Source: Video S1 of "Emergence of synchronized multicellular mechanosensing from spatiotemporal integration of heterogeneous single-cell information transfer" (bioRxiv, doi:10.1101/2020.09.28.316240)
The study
The authors grow monolayers of human umbilical vein endothelial cells (HUVEC) on the floor of a microfluidic channel, apply controlled fluid shear stress, record calcium in every cell, and use time-series statistics to ask how cells influence one another.

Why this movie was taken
It is the representative "step" experiment, in which shear stress is raised in one step, here to 0.2 Pa, for about 20 min. Cells are loaded with the fluorescent calcium indicator Calbryte-520 (greyscale, brighter when intracellular calcium is higher). Single panel, widefield fluorescence; Methods give a 20X oil objective for step experiments. Images were acquired at 0.5 Hz with 1 s exposure; this file has 240 frames and its printed clock runs from 0 to 1196 s, so about 5 s per frame on average. In the analysis, the first 10 s, before the flow is turned on, serve as baseline; no label marks the onset, and flow direction is not stated. Scale bar 100 µm.

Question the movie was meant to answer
How does the calcium signal of individual cells, and of the monolayer as a whole, behave over time when a step of shear stress is applied?

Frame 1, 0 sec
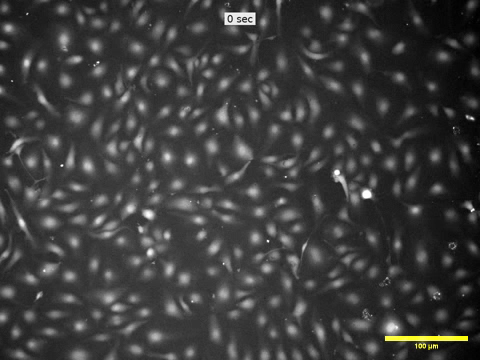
The system is a sheet of human endothelial cells, the lining that senses blood flow in vessels. In endothelium generally, shear acts on surface mechanosensors such as Piezo1 and triggers ATP release. The ATP opens P2X4 channels and activates P2Y receptors, whose IP3 signal empties calcium from the endoplasmic reticulum; entry across the plasma membrane refills the stores, and pumps clear the cytosol. The calcium helps drive nitric oxide production, and ATP or gap junctions can pass the signal to neighbours. The flow step asks whether each cell answers alone or with its neighbours, and whether the response lasts.

At clock 0, within the pre-flow baseline, the monolayer appears to be at rest: most cells share a moderate Calbryte signal, with no bright patch of neighbours that would suggest a spreading wave. The signal peaks over each cell's thick nuclear region, so the dark spaces between are probably thin, dim cell margins rather than bare floor. Cell long axes point in many directions, as expected without prolonged prior flow. A few compact, very bright cells may be calcium-overloaded, dying or simply rounded up. One frame cannot separate calcium from dye loading or thickness, so each cell's later change matters more than its present brightness.

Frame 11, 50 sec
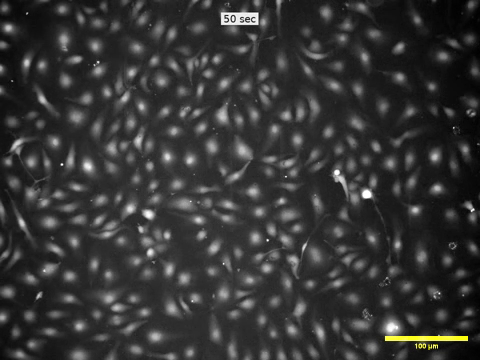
The monolayer has probably just come under flow, but by 50 s it has not mounted a collective calcium response. Between 20 and 26 s a loose fragment near the right edge shifts and the haze between cells begins to clear, as expected if moving fluid tugs at debris and washes fluorescent medium away. Flow therefore probably started then rather than at the stated 10 s. Some 25 s later most cells still hold nearly their starting Calbryte signal, and no bright front passes between neighbours.

A few scattered cells do brighten. Two neighbouring cells on the right climb gently from about 40 s, by about a third, and one plump cell in the left part of the sheet stands out by 50 s. This fits early store release or channel opening, with cells probably differing in receptor density, store filling or threshold. The lag may reflect ATP building up at the surface, but the frames cannot show this.

The long process beside the very bright rounded cell also becomes clearer. Calcium may be rising in it, or flow may be pushing it into focus.

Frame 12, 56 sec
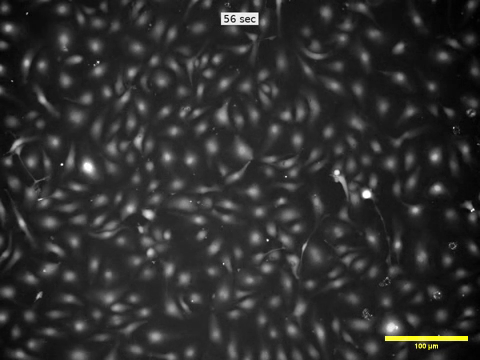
A single endothelial cell is now firing a strong calcium transient while the sheet around it stays quiet. The plump cell in the left part of the monolayer, already a little bright at 50 s, rises steeply within about 6 s. Its whole body brightens, including the thinner cytoplasm around the nuclear region, so calcium has risen throughout the cell. A slow start followed by a sharp rise fits regenerative store release, in which early calcium sensitises IP3 receptors and opens more of them; entry through Piezo1 or P2X4 could add to it or start it, and this signal cannot separate the two.

The adjacent cells keep their earlier Calbryte level, so neither gap junctions nor released ATP has visibly recruited them yet. The cell probably had a lower threshold or fuller stores than its neighbours. Without a marked flow onset, a spontaneous transient remains possible.

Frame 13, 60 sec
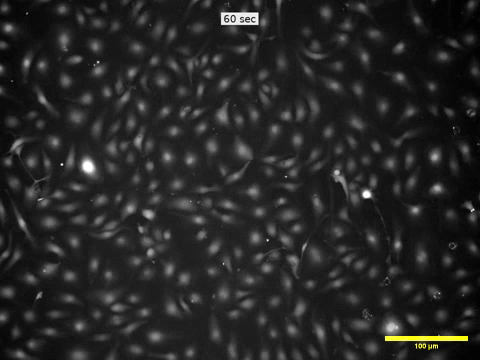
The firing cell's calcium is still climbing: release and entry are outrunning the SERCA and plasma-membrane pumps that would clear it. Over these 4 s its Calbryte signal saturates across most of the thick cell body and brightens in the thinner cytoplasm around it, so the true peak can no longer be read. The part of the saturated area that spreads outward is probably partly glare, not cell swelling.

Its neighbours, a few tens of micrometres away, still do not rise. In other endothelial sheets, intercellular calcium waves typically cross a cell within seconds, so the lack of any follower about 10 s after the steep rise began weakens the case for strong local coupling here. Flow may be carrying released ATP away, or the neighbours may be below threshold; a delayed response remains possible.

The rest of the sheet looks about 30% dimmer than at 50 s, but this is not a fall in calcium: cells, floor and dead debris all drop by the same factor as this one cell flares, so the picture's brightness is evidently being rescaled to its brightest objects. Relative to debris the other cells are steady, and from here each cell has to be judged that way.

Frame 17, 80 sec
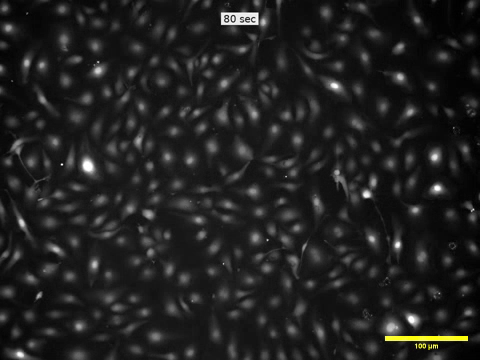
The monolayer is moving from one active cell to a scattered, unsynchronised calcium response. Over these 20 s, roughly ten cells in widely separated parts of the sheet brighten. A broad cell on the right climbs gradually, and the slender cell beside the long process follows a similar course. A cell near the lower right jumps within about 6 s at 70 to 76 s, and others in the upper half become bright only by 80 s. Most cells between them keep their earlier Calbryte signal.

So many onsets so close together make a purely spontaneous origin less likely for the first cell and suggest a shared stimulus, probably shear or the ATP it releases. Their order traces no front, which fits cells crossing individual thresholds at different times better than a signal relayed between neighbours, though weaker coupling could be hidden.

The first cell remains saturated about 20 s later, so its calcium stays high, probably because continued release or entry is offsetting the pumps.

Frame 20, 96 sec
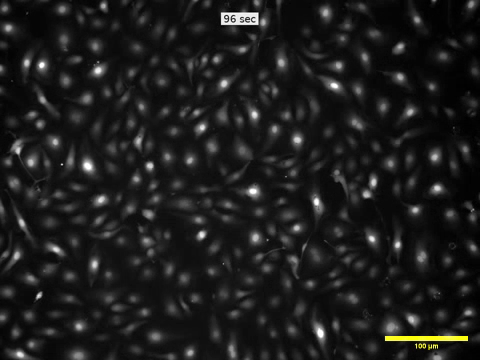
Calcium activity is now spreading through the whole monolayer, cell by cell. One cell near the lower edge fires by 86 s, an elongated cell right of centre by 90 s and several in the middle and upper left by 96 s; about a quarter of all cells have now passed half of their own rise, and many more have started. Some brighten slightly before jumping within about 5 s, which again fits store release crossing a threshold. Late responders lie among earlier ones, so no front is apparent. The growing number supports a shared stimulus reaching cells of different sensitivity, although local ATP or gap-junction signalling could still add to it.

The early responders are not yet recovering. The first cell and the early cell near the lower right look dimmer, but debris and dead cells dim as much or more because the display rescales as more cells light up. Relative to these, both cells hold about the level of 80 s or higher. Release or entry is therefore still matching or exceeding the pumps some 20 to 40 s after each cell fired.

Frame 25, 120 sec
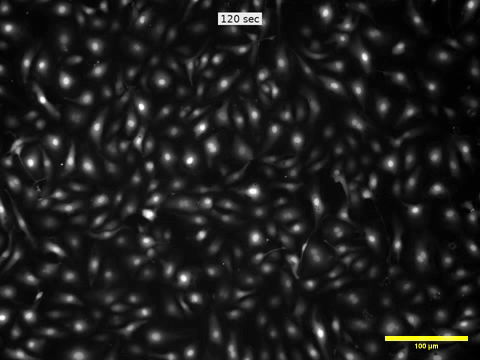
The monolayer's calcium response is still building steeply: over these 24 s most cells rise and hardly any fall, so what began as scattered cells is becoming a response of the whole sheet. About 60% of cells have now passed half of their own rise. Risers include cells in the upper left, the lower left, the lower middle and near the top right, while a broad, thin cell right of centre brightens more gradually. The picture understates this, because it keeps rescaling to its brightest cells while debris and dead cells sink.

The first responder only begins to ease after about 110 s. Judged against the debris it has lost little, so it has stayed near its peak for close to a minute, as expected if release or entry keeps balancing the pumps.

In the upper left, several adjacent cells climb together at about 110 to 116 s. This could reflect shared ATP or gap junctions, but similar thresholds or chance in such a crowded period could also produce it, and no front leads outward. The slender cell beside the first responder reaches half its rise only at about 100 s, some 45 s late, which argues against a fast direct relay from that cell.

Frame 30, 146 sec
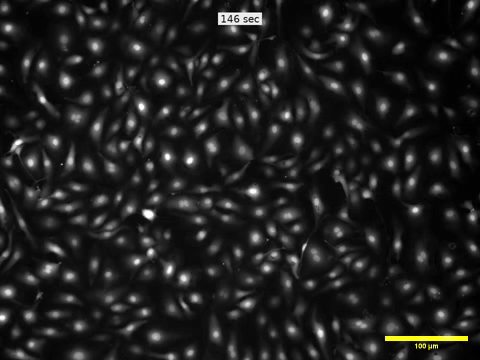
The endothelial sheet is now approaching the peak of a monolayer-wide calcium response: by 146 s more than 80% of cells have passed half of their own rise, and, judged against debris and unresponsive bodies, the typical cell is roughly three times as bright as at 50 s. Previously dim cells still rise in the upper left, centre, lower middle and near the scale bar, while early responders, including the first cell, clear theirs; risers still far outnumber fallers. Onsets spread over more than a minute, yet each rise is long enough to overlap the others, so unsynchronised cells add up to one broad response.

A small group below the compact, very bright cell tests local coupling. One cell brightens by about 126 s, a second climbs gradually to about 140 s, and the small rounded cell lying between them rises only from about 136 s. That order does not fit a simple relay from cell to cell, although shared ATP reaching cells of unequal sensitivity could still group them.

The compact cell joins in: it brightens to about three times its 50 s level and levels off by about 140 s. So it behaves as a living responder rather than a cell already overloaded with calcium.

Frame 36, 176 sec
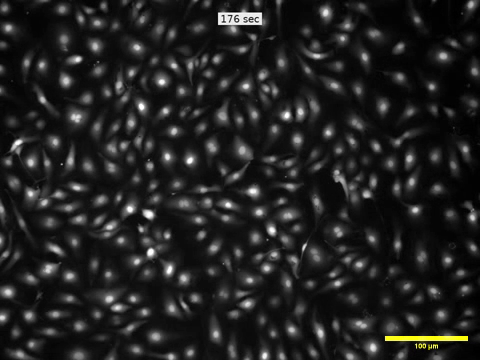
The endothelial sheet sits at the plateau of its collective calcium response: nearly every cell, over 90%, has now passed half of its own rise, and about as many cells are climbing as clearing. Judged against debris, the typical cell is still roughly threefold above its level at 50 s. Late risers include cells in the lower left and centre, and a broad central cell that brightens gradually. Slow climbs like this may reflect calcium entry or weak IP3 drive rather than one explosive store release. Early responders in the upper left and centre fade over tens of seconds, consistent with pumps outpacing supply.

Local coupling stays ambiguous. Right of centre, a cell brightens beside one already high, as ATP or gap-junction signalling could produce, but it takes many seconds. Because almost every cell responds in the end, a neighbour that follows is weak evidence of a link.

Below the compact cell, the small rounded cell reaches its own peak at about 160 s, while the compact cell starts to fall. That reversal argues against irreversible overload from injury.

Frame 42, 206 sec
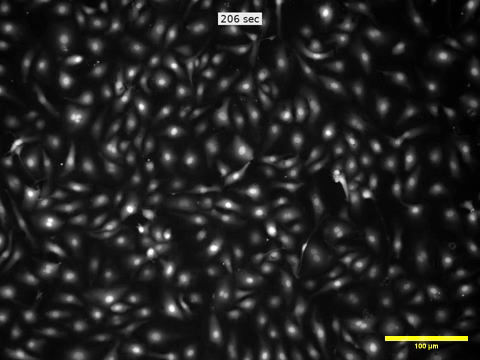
The endothelial sheet has passed its collective peak: over these 30 s cells clearing calcium outnumber those still rising by about five to one, and many of the first responders are well on the way down. Recruitment is ending with the last first-time responders. A broad cell near the left edge and a more central cell both rise steeply at about 180 to 196 s, far apart, while a cell in the lower left climbs more gradually. The broad cell's two bright centres probably mark two nuclei. It had stayed low while nearly every other cell fired, so this late, steep rise is its first response and points to a high threshold or weak input rather than empty stores.

The compact cell falls from saturation to a moderate Calbryte signal, completing a transient much like those of other cells. Two small cells nearby brighten as it declines. Delayed ATP or gap-junction signalling could link them, but independent thresholds would look the same, and no front spreads from the group.

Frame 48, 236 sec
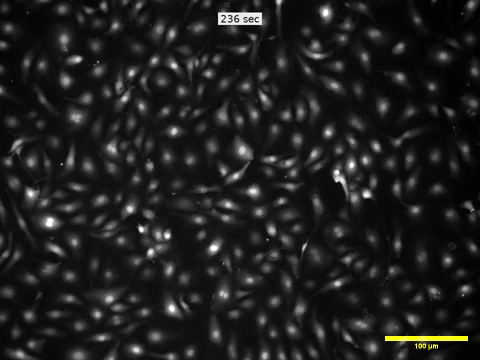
The endothelial sheet is recovering together: over these 30 s about two thirds of the cells lose calcium and hardly any gain it, so the typical cell drops from nearly three times to about twice its level at 50 s. Formerly bright cells in the upper left and lower left dim, and a saturated cell just below centre falls steadily to a moderate Calbryte signal. Pumps are probably outpacing release and entry as IP3 drive weakens, receptors desensitise or stores run down. Debris and dead cells brighten on the display over the same time, so bleaching or lamp drift cannot explain the fall.

The broad, two-centred cell near the left edge is an exception. About 40 s after its steep rise it holds a steady high level while adjacent cells stay dim, so sustained entry or continued release may be balancing its pumps.

Right of centre, two cells tens of micrometres apart brighten gradually, near others that do not follow. They could share ATP or simply have similar thresholds; no front links them. In general, cells that fired late also clear late, so each cell follows its own clock within the shared decline.

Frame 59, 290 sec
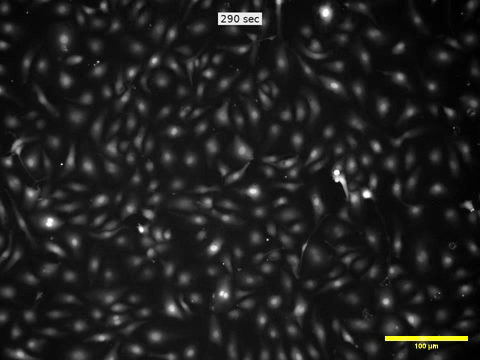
The endothelial sheet completes its collective recovery: by 290 s the typical cell has lost most of its rise, about four minutes after the first sign of flow. Pumps are probably clearing calcium faster than waning release and entry supply it. Shear presumably continues, so the likely cause is adaptation, through receptor desensitisation or emptier stores; debris brightens on the display meanwhile, so bleaching is not the reason.

Clearance times still differ between cells. The two cells right of centre that brightened together now part ways: one fades by about 256 to 270 s, the other mainly after 270 s. Around the compact cell, one small neighbour dims by 246 s while another takes until about 280 s. Shared input, if any, does not impose a common clearance time.

The two-centred cell near the left edge stays high about 100 s after its rise, easing only slowly, which favours sustained entry or repeated release. A cell in the lower middle, also with two probable nuclei, climbs gradually, and a small central cell rises only by 290 s while adjacent cells change little.

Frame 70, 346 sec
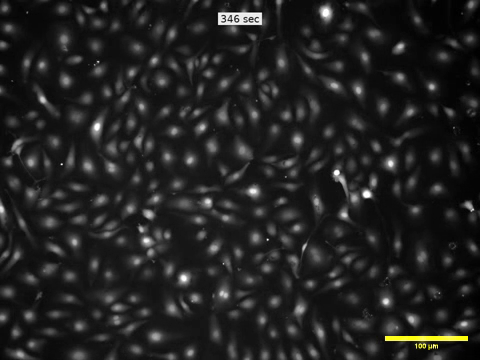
The endothelial sheet is not simply settling into silence: a modest new round of single-cell calcium transients starts while earlier ones end. An elongated cell in the upper left rises gently to about 310 s, then steeply by 320 to 326 s, and stays high. By 346 s, widely separated cells in the lower middle, on the right and at the left edge have fired, with most neighbours unchanged. Shear or ATP therefore probably still pushes some cells past threshold, although refilled stores or spontaneous activity could also explain these late rises.

The two-centred cell near the left edge loses its high Calbryte signal between about 300 and 320 s. After roughly 110 s high, this fairly quick fall suggests that sustained entry or release switched off and pumps took over.

A compact cell beside the small central cluster dims from about 320 s, and a small cell below it brightens mainly after 336 s. A delayed ATP or gap-junction influence is possible, but other cluster members do not follow together.

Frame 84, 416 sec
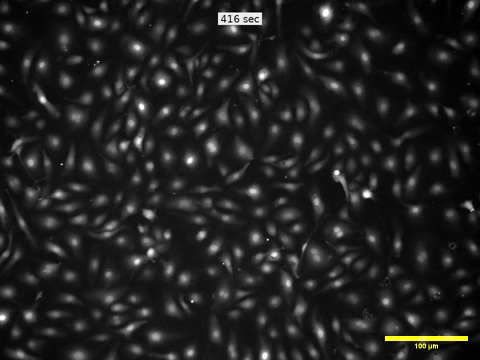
The endothelial sheet is producing a second, sparser round of calcium transients, now at its busiest: cells fire singly on top of a sheet that has otherwise recovered. Most cells firing at 346 s are clearing: the elongated upper-left cell and the one right of centre dim by 370 s, while the saturated lower-middle cell fades mainly between 370 and 390 s. Replacements rise near the top left, at the lower-left and bottom edges and, by 406 s, right of centre, where a cell with two probable nuclei brightens.

Near the centre, three cells roughly 30 to 40 µm apart rise within about 10 to 15 s, two by 370 s and the third by 380 s. This is suggestive of shared ATP or gap-junction input, but intervening cells stay at their earlier Calbryte level, and similar thresholds could do the same. One of the three falls from 390 s; the others stay high, so even closely timed cells clear independently.

Nearly every cell already fired in the first wave, the first two of these three included, so most late rises are repeats. Stores have probably refilled enough to release again, while most cells stay quiet, as partial adaptation would predict.

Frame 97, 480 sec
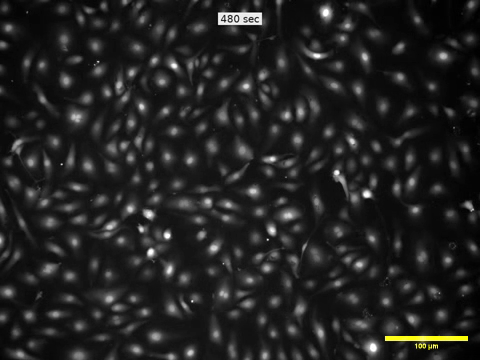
The endothelial sheet is still in turnover about 8 min into the recording, with fresh calcium transients replacing those being cleared. A large bright upper-left cell dims by 450 s, and several lower-central cells active at 416 s also fade. Meanwhile, scattered cells in the upper left and upper right brighten by 450 s, and one beside the scale bar saturates by about 470 s, far from other new responders.

Individual kinetics differ widely. In the lower centre, one small cell completes a transient within about 50 s, as if brief release was quickly overtaken by pumps. A small rounded cell in the central cluster saturates by 450 s and stays high, suggesting continued release or entry.

Near the centre, two touching cells brighten from about 460 s, one more slowly, and another close pair follows by 480 s. Gap junctions or shared ATP could link each pair, but other adjacent cells barely change and no front spreads, so any coupling looks short-range.

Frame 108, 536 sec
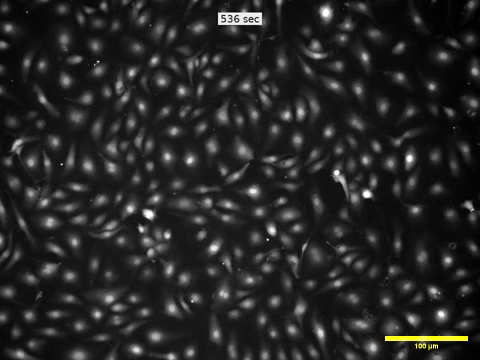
The endothelial sheet stays in sparse turnover almost 9 min in, with calcium clearance now outnumbering clear new rises. Two cells on the right, nearly 200 µm apart, both climb by about 510 s and remain high, while cells between them do not follow. Such near-simultaneous firing without a relay shows that close timing alone is weak evidence for coupling.

Recovery again varies: a small rounded cell in the central cluster falls mainly between 500 and 535 s, probably as release or entry stops and pumps take over. The cell beside the scale bar stays saturated longer, then dims from about 516 s, and the two-centred cell right of centre fades mainly after that.

The compact cell at the cluster's edge, which had recovered by about 236 s, is bright again, but it got there slowly. It has climbed since about 320 s along with a gentler brightening of most cells, so this is not a second transient like its first. Slow calcium entry could lift it, and part of the climb may come from the changing display scale.

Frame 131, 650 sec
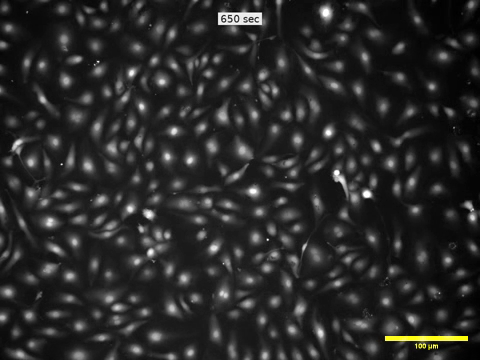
The endothelial sheet is calmer almost 11 min in: only a handful of cells start a new rise over nearly two minutes, and few reach saturation. The two distant cells on the right that rose together also fall together, largely by 576 s, while cells between them stay near their earlier Calbryte level. Similar release and pumping kinetics after near-simultaneous onsets could produce this match, without any visible link.

As the upper of these two recovers, a neighbour to its left peaks at about 575 to 595 s, then dims by 650 s. Delayed ATP or gap-junction input is possible, but other adjacent cells do not follow. A cell right of centre starts a separate rise by 590 s and is still high at 650 s, suggesting continued release or entry.

The compact cell eases only slightly by 650 s as a small cell lower in its cluster brightens. So it is holding a raised level rather than completing a second transient, and its reversible early response remains the better evidence that it is alive.

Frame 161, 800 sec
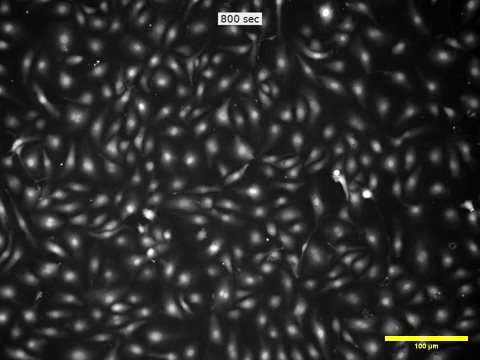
The endothelial sheet is now at its quietest since the response began, with most cells holding a moderate, nearly unchanged Calbryte signal across these 150 s. The clearest event is a recovery: the cell right of centre that was still high at 650 s fades through about 700 s and reaches its neighbours' level by roughly 726 s. Pumps probably overtook a release or entry that had lasted over a minute, and adjacent cells neither rise nor fall with it.

New activity is sparse and weak. An elongated cell lower on the right brightens gradually, as does a small cell in the lower middle, both without saturating; such slow climbs could reflect modest entry or weak IP3 drive.

If flow continues, the decline suggests that desensitisation, lower ATP or depleted stores keeps most cells below threshold. Late adaptation is therefore plausible, although another lull is possible, and bleaching could hide small responses.

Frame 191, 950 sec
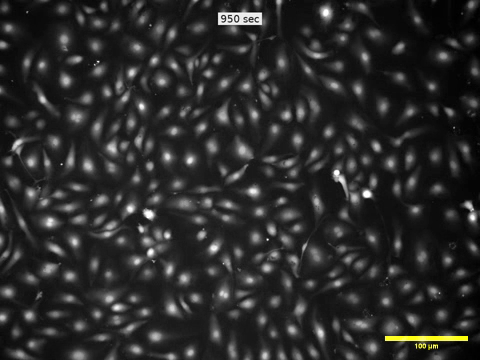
The endothelial sheet remains near rest, now for a second 150 s stretch: most cells hold a moderate, almost unchanged Calbryte signal, suggesting leak and entry are balanced by pumping. One exception is a cell at the right edge, touching an irregular bright body. Its calcium rises by 826 s, climbs to near saturation by about 876 s and then begins to ease, remaining well above its starting level at 950 s. This slow climb and long plateau fit prolonged entry or repeated weak release better than one explosive store discharge, and nearby cells do not follow.

That lone response shows the indicator can still report a large rise, so bleaching alone cannot explain the quiet. The longer calm strengthens the case for late adaptation over another brief lull: if shear continues, most cells are probably below threshold through receptor desensitisation, less ATP or partly emptied stores, which this signal cannot tell apart.

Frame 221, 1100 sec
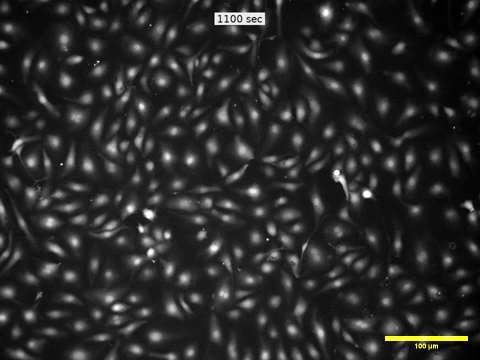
The endothelial sheet stays near rest, and its one remaining clear calcium response is now ending. The cell at the right edge keeps clearing calcium: its Calbryte signal falls gradually, most noticeably between about 976 and 1050 s, and is moderate by 1100 s. The irregular bright body touching it changes much less, so a local focus or illumination shift is an unlikely cause. From its rise by 826 s, this cell's response has lasted over four minutes, much longer than the brief early transients, probably because weak entry or release faded slowly while pumps kept working. Neighbouring cells again show no matching rise or fall.

No clear new transient replaces it, so the turnover that sustained earlier activity has nearly stopped. If shear continues, about 450 s of sparse firing further favours adaptation over a short lull. The resting signal alone cannot show whether receptors are desensitised, ATP is lower or stores are depleted.

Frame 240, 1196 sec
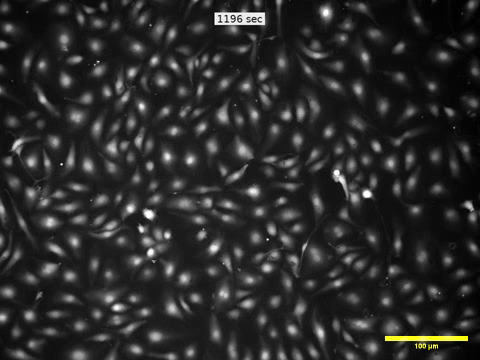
The endothelial sheet ends the recording in a quiet, steady state: over these 96 s no cell shows a clear new calcium transient, and the right-edge cell that responded last stays moderate. Steady Calbryte signal in nearly every cell suggests that leak and entry are balanced by pumping, though small or brief rises could be missed.

Across the whole movie, the monolayer gave one large response made of unsynchronised cells. Nearly every cell fired, most of them passing half of their rise between about 80 and 170 s; the sum peaked at about 150 to 180 s, roughly threefold up, and had mostly fallen by 290 s. A sparser round of single-cell transients followed until about 540 s, and few came after that. No front crossed the sheet. If shear continued throughout, this best fits a shared stimulus followed by adaptation, through receptor desensitisation, less ATP or partly emptied stores. Whether resting calcium settled above its starting level cannot be read, because the display scale changed. Only a second stimulus, such as added ATP or another flow step, could begin to separate these.

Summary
In endothelium generally, shear opens mechanosensitive channels such as Piezo1 and releases ATP, which activates P2X4 and P2Y2 receptors, raising calcium through entry and store release [PMC6297820]; pumps clear it.

Here the HUVEC sheet starts near rest. Debris shifts and haze begins to clear at 20 to 26 s, so flow probably starts then. Two cells on the right climb gently from about 40 s and one cell on the left fires strongly at about 56 s. The rest follow cell by cell: about a dozen of some 300 measured cells have passed half of their rise by 80 s, a quarter by 96 s, 60% by 120 s and over 90% by 176 s. Calcium signal peaks for the sheet at about 150 to 180 s, roughly threefold above its level at 50 s, and most of the rise is gone by 290 s. Single-cell transients then return in a minority of cells, mostly between 346 and 536 s, and almost cease after about 650 s. One slow response at the right edge lasts from about 826 to 1100 s.

The picture is rescaled as cells light up: debris and dead cells sink to roughly a third of their brightness by 120 s and partly return. The size of the collective response is therefore hidden on screen, and the threefold figure is approximate.

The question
Largely answered. After the step, almost every cell gives one calcium transient, typically rising over tens of seconds and half cleared about 70 s after its peak, with its own onset. The monolayer sums these into one broad response that starts within about 30 s of the first sign of flow, peaks about two minutes after that sign and decays over the next two. A smaller second round and near-quiet follow, which fits adaptation if flow continued.

The movie cannot prove that shear caused this, because flow onset is inferred and there is no no-flow control. Rescaling and saturation make true amplitudes, and any lasting change in resting calcium, uncertain. Onset order shows no gradient across the sheet, so no front crossed it.

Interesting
1. Adjacent cells fire slightly closer in time than chance. Pairs about 18 to 24 µm apart reach half-rise about 26 s apart, against about 30 s for shuffled cells, and the effect is gone beyond about 30 µm. This would fit weak, short-range coupling through ATP or gap junctions, but blurred light from a neighbour could contribute. Confidence is low to moderate; apyrase or a gap-junction blocker would test it.

2. The compact cell in the centre left gives a threefold transient that peaks at about 140 s and is back to its starting level by about 236 s, so it is a living responder. The very bright rounded cell instead dims and brightens with the debris, mostly through rescaling, and shows no comparable transient. Confidence is moderate, because saturation hides its early level; a viability dye would help.

3. A cell near the top, right of centre, fires at about 96 to 110 s and never fully recovers, declining only slowly to the end while almost all others clear by 290 s. It may have sustained entry or poor clearance. Confidence is moderate; removing external calcium would test it.

